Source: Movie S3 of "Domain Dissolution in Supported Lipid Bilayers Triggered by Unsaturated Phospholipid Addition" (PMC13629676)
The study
The authors burst giant unilamellar vesicles on glass to make flat supported lipid bilayer patches of DOPC, DPPC and cholesterol, which have coexisting liquid-ordered (Lo) and liquid-disordered (Ld) phases. They add small liposomes of defined composition and film the patches by fluorescence microscopy. There are no cells.

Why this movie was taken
It tests a patch with a different starting balance of Lo and Ld from the main 2:2:1 mixture. The movie legend gives DOPC/DPPC/cholesterol 54:30:16 mol%; the main text's order of citation would instead suggest 19:55:25, so the composition is not certain. Unlabelled 100% DOPC liposomes (0.1 mg/mL) are added at 0 s. Three panels show the same field: left, TRITC, TR-DHPE marking the Ld phase (red); middle, FITC, TF-Chol marking the Lo phase (green); right, overlay. The printed clock runs from 00:00:00 to 00:09:32, about 2 s per frame if frames are evenly spaced. Scale bar 5 µm.

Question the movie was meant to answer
What happens, if anything, to the patch and to the distribution of the two markers after DOPC liposomes are added, and when?

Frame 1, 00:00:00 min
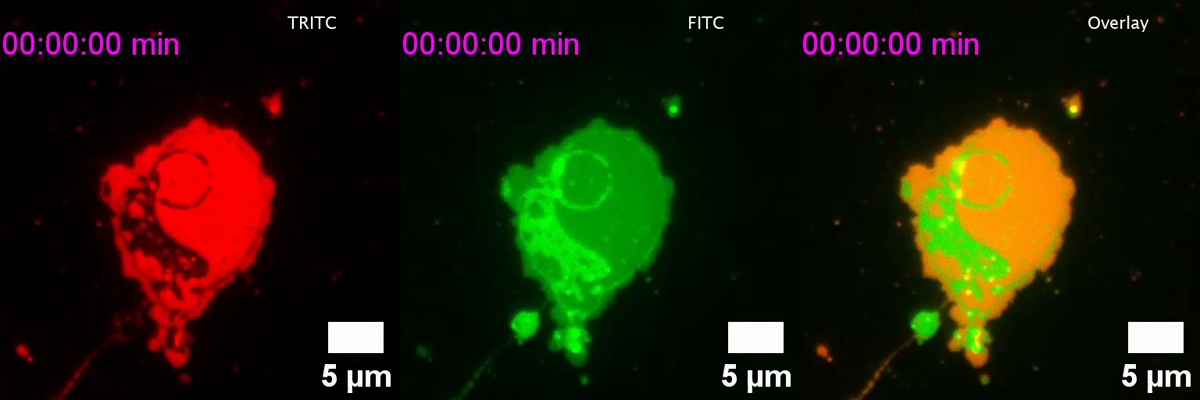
This supported bilayer is a single membrane sheet left on glass by a burst vesicle, with a thin water layer probably keeping its lipids mobile. Unsaturated DOPC packs loosely and dominates the Ld phase; saturated DPPC packs tightly with cholesterol into Lo. In such mixtures, line tension from the thickness mismatch at phase boundaries favours compact, round domains, while friction with the glass and pinning slow their rearrangement. Adding DOPC liposomes asks whether incoming lipid fuses with or exchanges into the patch, expanding it, shifting the Lo/Ld balance, or leaving it unchanged.

At 0 s the patch is phase-separated and mostly Ld: TR-DHPE fills a broad, even region and is largely excluded from an irregular Lo domain along one flank. That Ld majority fits 54:30:16 better than 19:55:25, though one patch cannot settle it. TF-Chol is strongest in the Lo domain but clearly present in Ld, so it reports enrichment rather than exclusive partitioning. Small Ld islands within Lo, and a thin, broken Lo ring enclosing a round Ld area, suggest that the domains have not relaxed to minimal boundary length. Spots bright for both markers are probably attached vesicles or extra membrane layers. The scalloped outer rim is mostly Ld, so arriving DOPC would meet fluid membrane there. No response can be judged yet.

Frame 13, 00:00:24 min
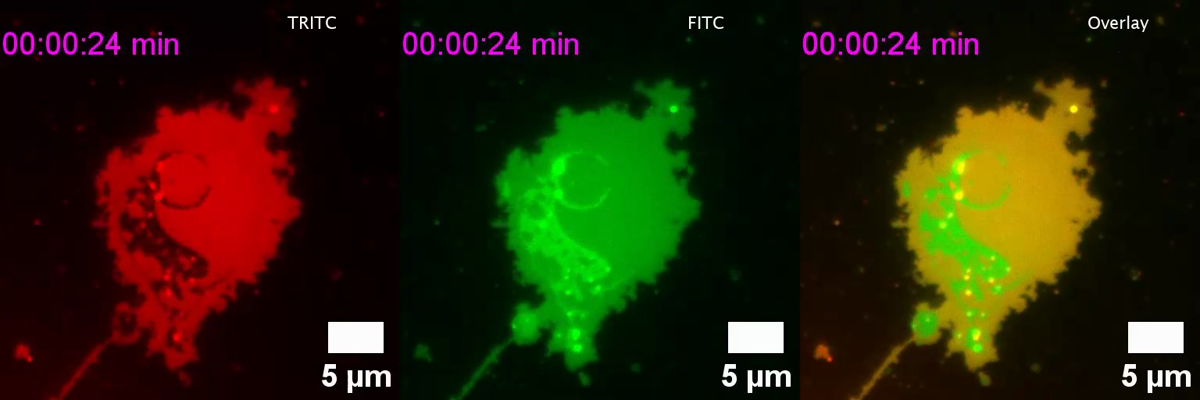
The patch is taking up the unlabelled DOPC and spreading over the glass. Little changes by 4 s, but by 8 s its Ld margin advances in jagged lobes. A small Lo-rich fragment beside the base becomes broadly joined by about 8-12 s, and around 16-20 s another front joins a small satellite patch. This suggests that liposomes fuse at or near the open bilayer edge, where exposed lipid packing is most disturbed, and lateral diffusion mixes old dye into the added membrane. By 24 s the sheet has grown by over 40% and Ld has lost about 20% of its TR-DHPE brightness, yet the TR-DHPE summed over the patch has not fallen, so the dimming is mainly dilution rather than bleaching. The irregular fronts probably reflect uneven adhesion or pinning.

The main Lo domain largely persists, but a faint TR-DHPE-poor line inside the rim disappears by about 12 s and the Lo ring thins and opens on the side away from the main Lo domain. Added DOPC probably draws DPPC and cholesterol out of these thin strands first. TF-Chol in Ld brightens by about 10%. Sterol leaving Lo could do this, but the patch's total TF-Chol signal also rises by about a third, so thinning out the dyes probably relieves quenching, perhaps energy transfer to TR-DHPE. More spots bright for both markers appear within Lo, possibly buds or local extra membrane.

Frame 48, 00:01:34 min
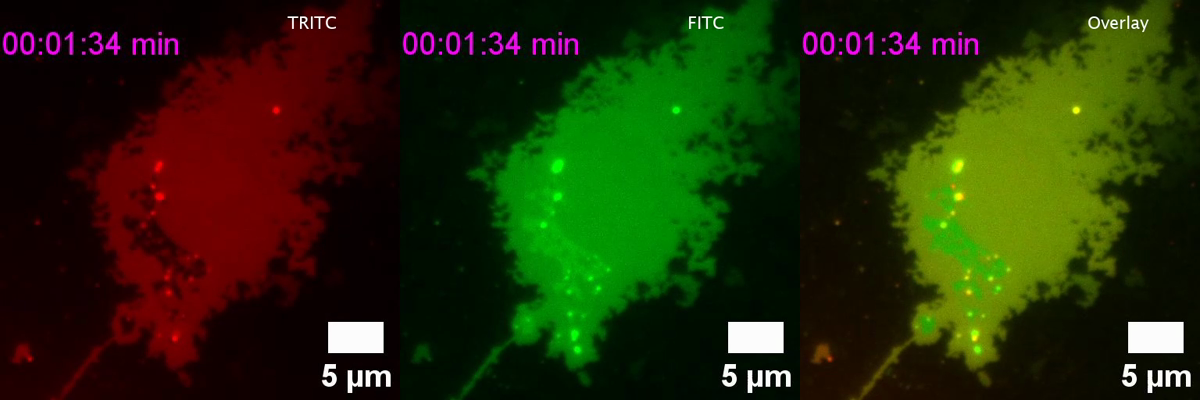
The patch keeps absorbing DOPC, and its Lo phase is now dissolving. The Lo ring goes first: its upper arc is lost by about 48 s, and its lower arc shortens to a stub by 60 s and is gone by 94 s. No Lo visibly accumulates at its base, favouring dissolution over retraction. The main Lo domain then shrinks, mostly at its upper end and outer flank, to roughly half its starting area, while TF-Chol's contrast between the phases also weakens. Incoming DOPC probably dilutes Ld in DPPC and cholesterol, so both leave Lo until the phases rebalance.

Spreading is fastest past the joined satellite, where the front runs out of view; the opposite margin barely moves until about 80 s. Advancing lobes leave pockets of bare glass, consistent with local pinning. Both markers are dimmest at the farthest tip, supporting dilution, with dye diffusion lagging behind growth. A small isolated fragment off the patch also grows a new arm by about 1:10 and dims as its fixed dye spreads out, so it is taking up DOPC too. Spots bright for both markers persist where Lo has vanished, so they are probably attached membrane that mixes slowly with the sheet, not Lo remnants.

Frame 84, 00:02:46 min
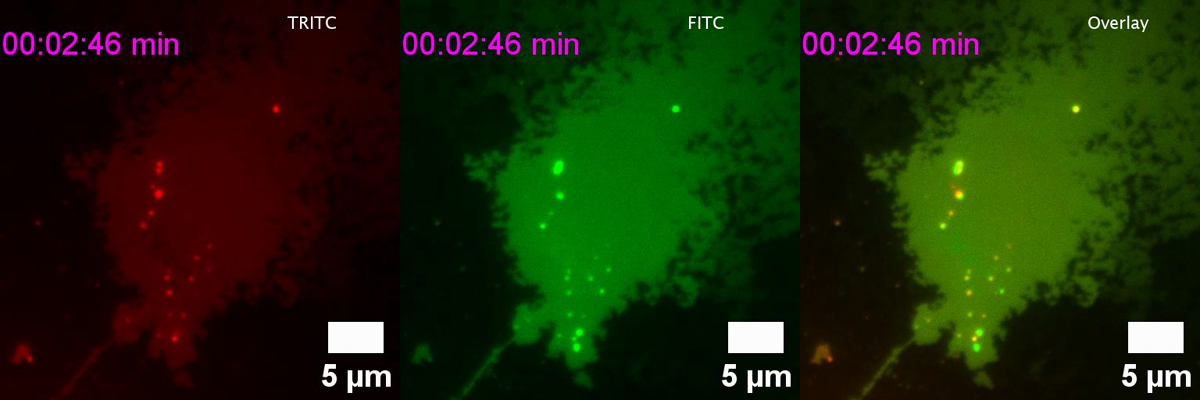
The patch is losing the last of its visible Lo phase and is close to one mixed fluid sheet. The remnant thins and fragments in place, and the Lo core of the fragment that joined near the base of the thin tether fades too, by about 2:30. At 2:34 a broken TR-DHPE-poor strip, about a tenth of the original Lo domain, is left; by 2:46 TR-DHPE fills the area almost evenly, leaving a barely visible trace with a slight TF-Chol excess. Continued DOPC uptake has probably carried the membrane out of its two-phase region, although domains below optical resolution could remain.

The sheet keeps spreading, adding very dim membrane beyond both flanks while the older core stays brighter. TR-DHPE falls more than TF-Chol. An isolated fragment off the patch keeps its shape and hardly dims over this interval, so dilution probably outweighs bleaching; TF-Chol released from Lo, or dye relieved of quenching, may partly offset its own dilution.

Most spots bright for both markers stay fixed as the Lo around them vanishes, supporting their reading as attached membrane. One faint spot seems to drift about 2 µm, so some may be only loosely held.

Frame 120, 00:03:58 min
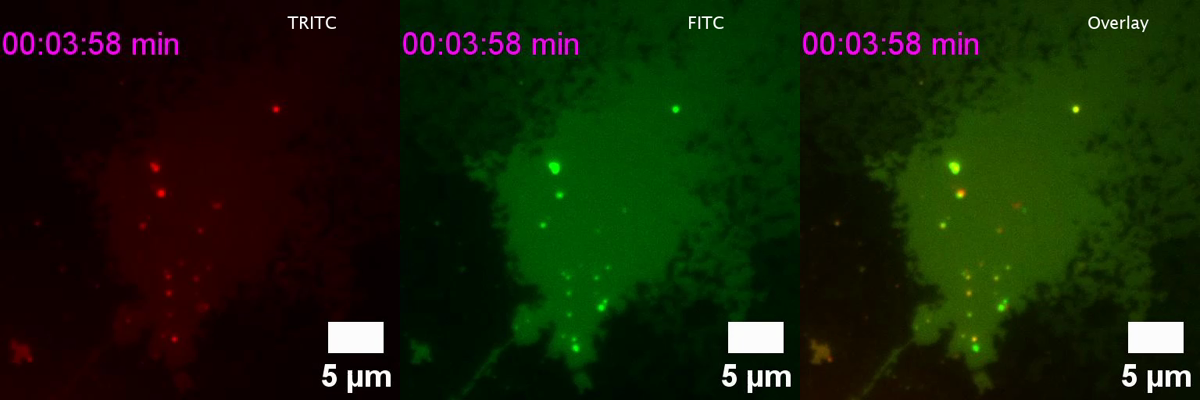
The patch has finished dissolving its visible Lo phase, and now behaves as one fluid sheet. The last faint TF-Chol-rich trace near the base fades by about 2:58-3:10, and neither marker shows new domains afterward. DOPC has probably kept the mixture outside the two-phase region.

Spreading continues about as fast as before within the view: dim, gappy membrane covers nearly all the glass beside the upper flanks and begins to pass the base on the side away from the tether, while the core outline barely moves. The isolated fragment puts out another arm by about 3:10, so liposomes are still being taken up. The core loses brightness in both markers, TR-DHPE more so. The fragment keeps nearly all its summed TR-DHPE meanwhile, so dilution and dye escape explain the fading better than bleaching.

Several attached bodies become mobile. One leaves the row of spots along the former Lo and wanders into the interior, and a TF-Chol-bright spot near the base travels about 3 µm to sit beside another. The large two-lobed spot turns nearly in place, as if tethered. Slight marker offsets on moving spots may only reflect sequential exposure. Loss of Lo may have freed these probable vesicles or buds, extending the earlier view that most were fixed.

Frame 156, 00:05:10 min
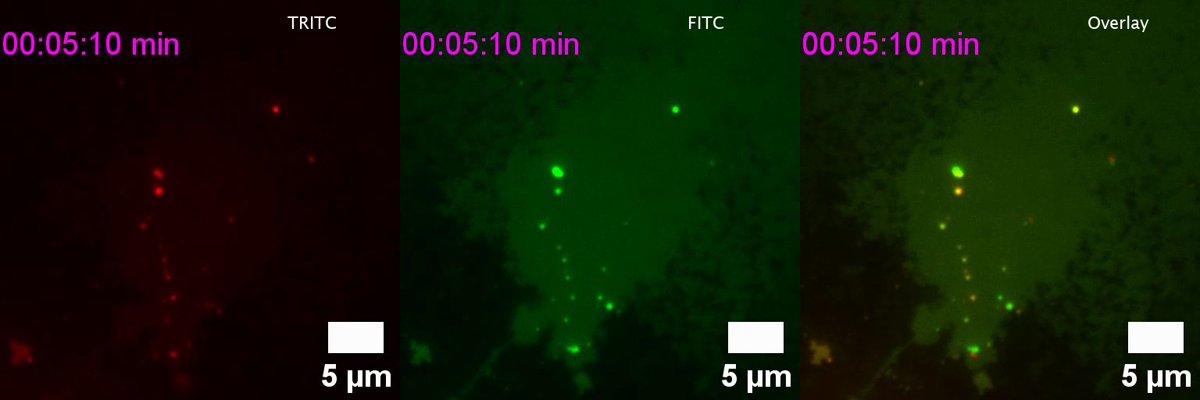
The patch stays a single visible fluid phase, and its dye is draining into the added membrane. The older core dims steadily in both markers and stays nearly even inside, while the newer sheet around it changes much less and meets it at a step that remains near the old margin. Dye therefore probably crosses that edge more slowly than it mixes within the core; unresolved gaps in the newer sheet could both dim it and slow the escape. No TF-Chol-rich domain returns. The isolated fragment dims less than the core, which still favours dye escape, with some bleaching possible. Spreading is still visible: a new lobe covers part of the tether-side flank by about 4:22-4:46, and faint, gappy membrane extends past the other side of the base, while the glass beside the tether stays bare.

One mobile TR-DHPE-bright body crosses the core's edge by about 4:34 and continues about 3 µm into the newer sheet. The old rim does not stop it, though a body gliding just above the membrane would look similar.

Near the base, several scattered small bodies settle into a loose row by about 4:46, which bends by 5:10. They may be vesicles strung along an unresolved lipid tubule, or simply neighbours that limit each other's motion. The two-lobed body keeps turning nearly in place.

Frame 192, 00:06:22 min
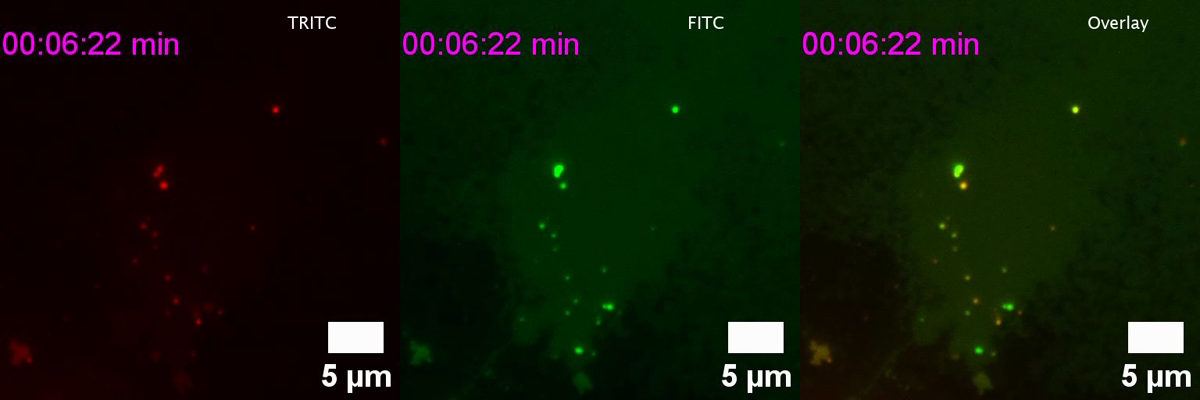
The patch stays a single visible fluid phase, and its core keeps fading toward the surrounding sheet in both markers, with no TF-Chol-rich domain returning. The visible outline gains little: faint membrane fills gaps beside the base on the side away from the tether, while the glass beside the tether stays bare. Continued dye escape, with some bleaching, therefore probably explains the dimming better than much new DOPC uptake, although most of the advancing front may now lie outside the view.

The attached bodies now show most of the activity. The row near the base breaks up: by 5:58 one member reaches the fixed body above it, then moves apart by 6:22 without visibly merging. This independent motion weakens my tubule idea. At the base, a TR-DHPE-bright body leaves while its TF-Chol-bright neighbour stays, so they were separate, differently composed bodies. Such differences suggest lipid exchange with the sheet is slow or blocked.

The TR-DHPE-bright body that left the core moves about 7 µm farther outward, extending the mobile region, though gliding above the sheet remains possible. The two-lobed body still turns nearly in place.

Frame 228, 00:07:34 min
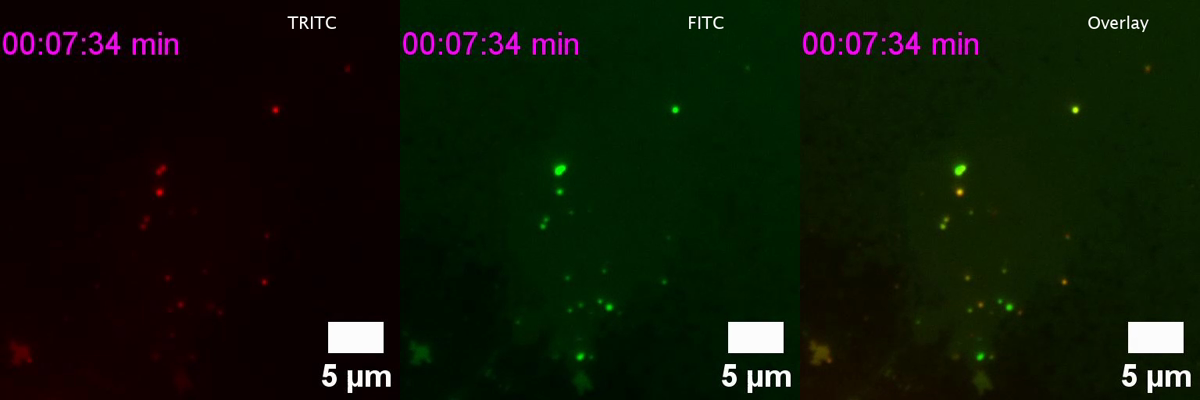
The patch stays one visible fluid phase close to its final state: its core keeps fading in both markers and is now hard to tell from the surrounding sheet, and no TF-Chol-rich domain returns. Most of the outer margin lies beyond the view; within it, faint membrane only slowly fills remaining gaps, and bare glass persists beside the tether, so little net DOPC uptake is visible. The isolated fragment again changes little, consistent with dye spreading more than bleaching.

The attached bodies still move independently. The TR-DHPE-bright body in the outer sheet first moves outward to the edge of the view, then, if it is the same body, turns back and wanders, ending about 7 µm from its start, which suggests diffusion rather than being carried by spreading membrane. Another appears to leave the base and reach the core's flank by about 7:22, then slows; its weaker TF-Chol signal shows that it carries both markers. The two-lobed body keeps turning while the spot below it shifts slightly away, so the two are probably not rigidly joined. Lower down, a small body comes to lie beside a fixed one without visible merging.

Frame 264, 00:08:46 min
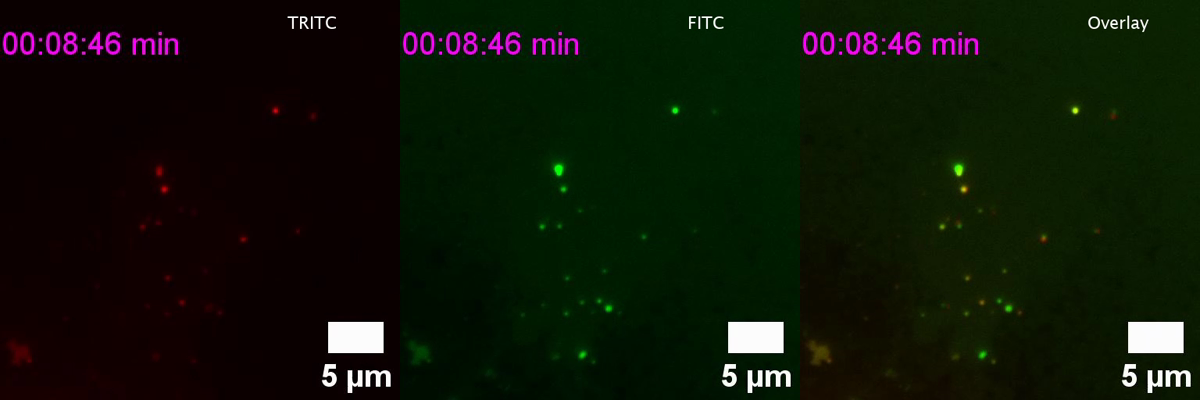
The patch remains one fluid sheet, and its dye is nearly evened out: the core barely stands out in either marker, and no TF-Chol-rich domain returns. The narrow membrane at the base also fades almost into its surroundings, while the isolated fragment keeps its contrast. This difference fits dye escaping through continuous membrane more than bleaching. Within the view, spreading is limited to slow, faint filling of gaps beside the base.

The attached bodies keep moving. The TR-DHPE-bright body in the outer sheet wanders back inward, ending about 5 µm from its start. The body that had reached the core's flank travels about 6 µm into the core's interior, then partly reverses. Such reversals support diffusion, and the passage over the old margin again shows no obstacle to these bodies there. The two-lobed body swings back and forth rather than turning steadily, probably thermal motion about a tether.

The small body lying beside a fixed one moves around it and separates by about 1 µm, so it was not firmly bound. These bodies stay bright while the sheet beneath them fades, so they probably exchange little lipid with it.

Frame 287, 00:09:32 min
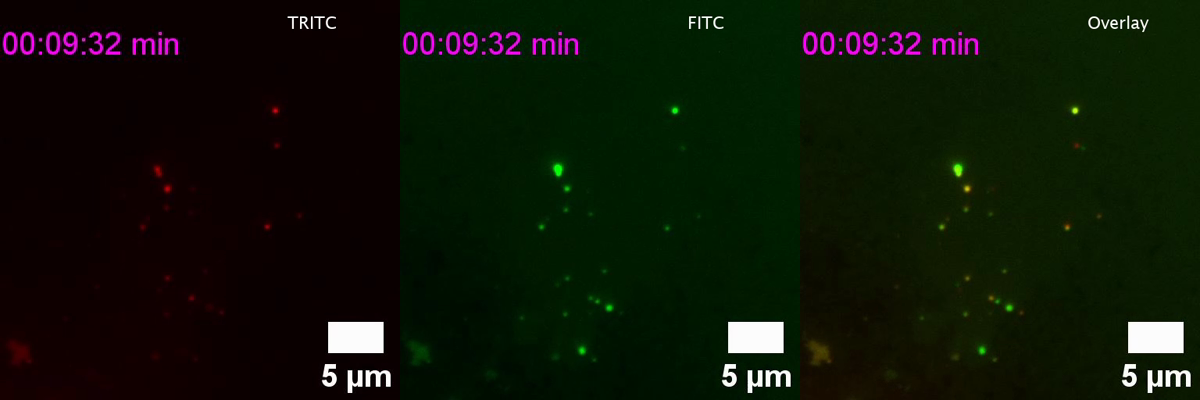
The patch ends the movie as a single visible fluid phase, with its core almost level with the surrounding sheet in both markers and no TF-Chol-rich domain returning. Within the view only faint filling of the last gaps beside the base and flank continues, and some bare glass remains beside the tether, so spreading has nearly stopped here, perhaps because the liposomes are depleted or the membrane edge is pinned.

The attached bodies remain mobile to different degrees. The TR-DHPE-bright body in the outer sheet, if it is the same one throughout, crosses about 5 µm between 9:06 and 9:16, then slows about 3 µm from a fixed spot. The body that had entered the core moves back outward about 2.5 µm until about 9:08, then stays put, suggesting local capture. The two-lobed body keeps swinging.

Overall, the patch spread within about 8 s and lost visible Lo by about 3 min. Uptake of DOPC best explains both: in a companion movie, liposomes matching a 2:2:1 patch also make it spread and fade, yet its TR-DHPE-poor domains remain visible for 20 min. Spreading alone therefore does not dissolve Lo; the change in composition does.

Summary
This supported bilayer is a fluid lipid sheet whose Lo and Ld phases coexist only while its DOPC, DPPC and cholesterol stay in suitable proportions. At 0:00 it is mostly Ld, with an irregular Lo domain and a thin Lo ring. By about 8 s after DOPC liposomes are added, its edge advances in jagged lobes, and by 16-20 s it joins a satellite patch. The liposomes probably fuse at or near the open edge. In the first minute the sheet grows by about 80% while its summed TR-DHPE stays nearly constant, so unlabelled lipid is diluting the dye. DPPC and cholesterol probably leave Lo for the enlarged Ld: the ring is gone and the main domain is halved by about 1:34, and visible Lo is lost by about 2:46-3:10. Faint, gappy membrane keeps covering glass until about 6 min, with only slow filling afterward; much of the front is then out of view. The old core drains toward the newer sheet, with a step at its old margin that persists for minutes, and nearly matches it by 9:32. Bodies bright for one or both markers outlast Lo; some stay fixed and others wander independently.

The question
After DOPC is added, the patch expands from about 8 s, loses visible Lo by about 3 min, and becomes one visible fluid phase through which both markers spread almost evenly. The movie answers what happens and when clearly, but the mechanism only partly. Frames at 0:00, 0:08-0:24, 1:34 and 2:34-3:10 show spreading and Lo loss; 5:10-9:32 show homogenization. Fusion is inferred because the liposomes are unlabelled. There is no liposome-free control, but a companion 2:2:1 patch given 2:2:1 liposomes spreads and fades while keeping its TR-DHPE-poor domains for 20 min, so changed composition, not spreading or illumination alone, best explains the loss of Lo. TF-Chol contrast between phases fades even in that control, so TR-DHPE exclusion is the safer sign of Lo. Domains below optical resolution could remain. The Ld-rich start favours 54:30:16, and the companion movie labelled 19:55:25 starts mostly Lo, which agrees with the legends.

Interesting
1. The attached bodies stay bright while the sheet fades, so they probably exchange lipid slowly, as separate vesicles or buds with tight necks would. Confidence is moderate. Bleaching single bodies and watching for recovery, with confocal z-sections, would test this.

2. The thin Lo ring disappears before the bulk Lo domain, without visible Lo piling up at its base. Its high boundary-to-area ratio could speed dissolution, although its position near incoming DOPC could matter too. Confidence is moderate. Comparing dissolution times across domain widths and distances from the edge would separate these.

3. The isolated fragment works as a small internal control. It grows in steps to about twice its area, with new arms near 1:10 and 3:10, and keeps most of its summed TR-DHPE, losing about a quarter by 9:32. Bleaching therefore explains little of the core's fading. Its summed TF-Chol more than doubles, although no labelled lipid was added, so dilution probably relieves quenching, perhaps energy transfer to TR-DHPE. TF-Chol brightness is then not a simple count of sterol. Confidence is moderate. Patches carrying TF-Chol without TR-DHPE, or lifetime imaging, would test this.

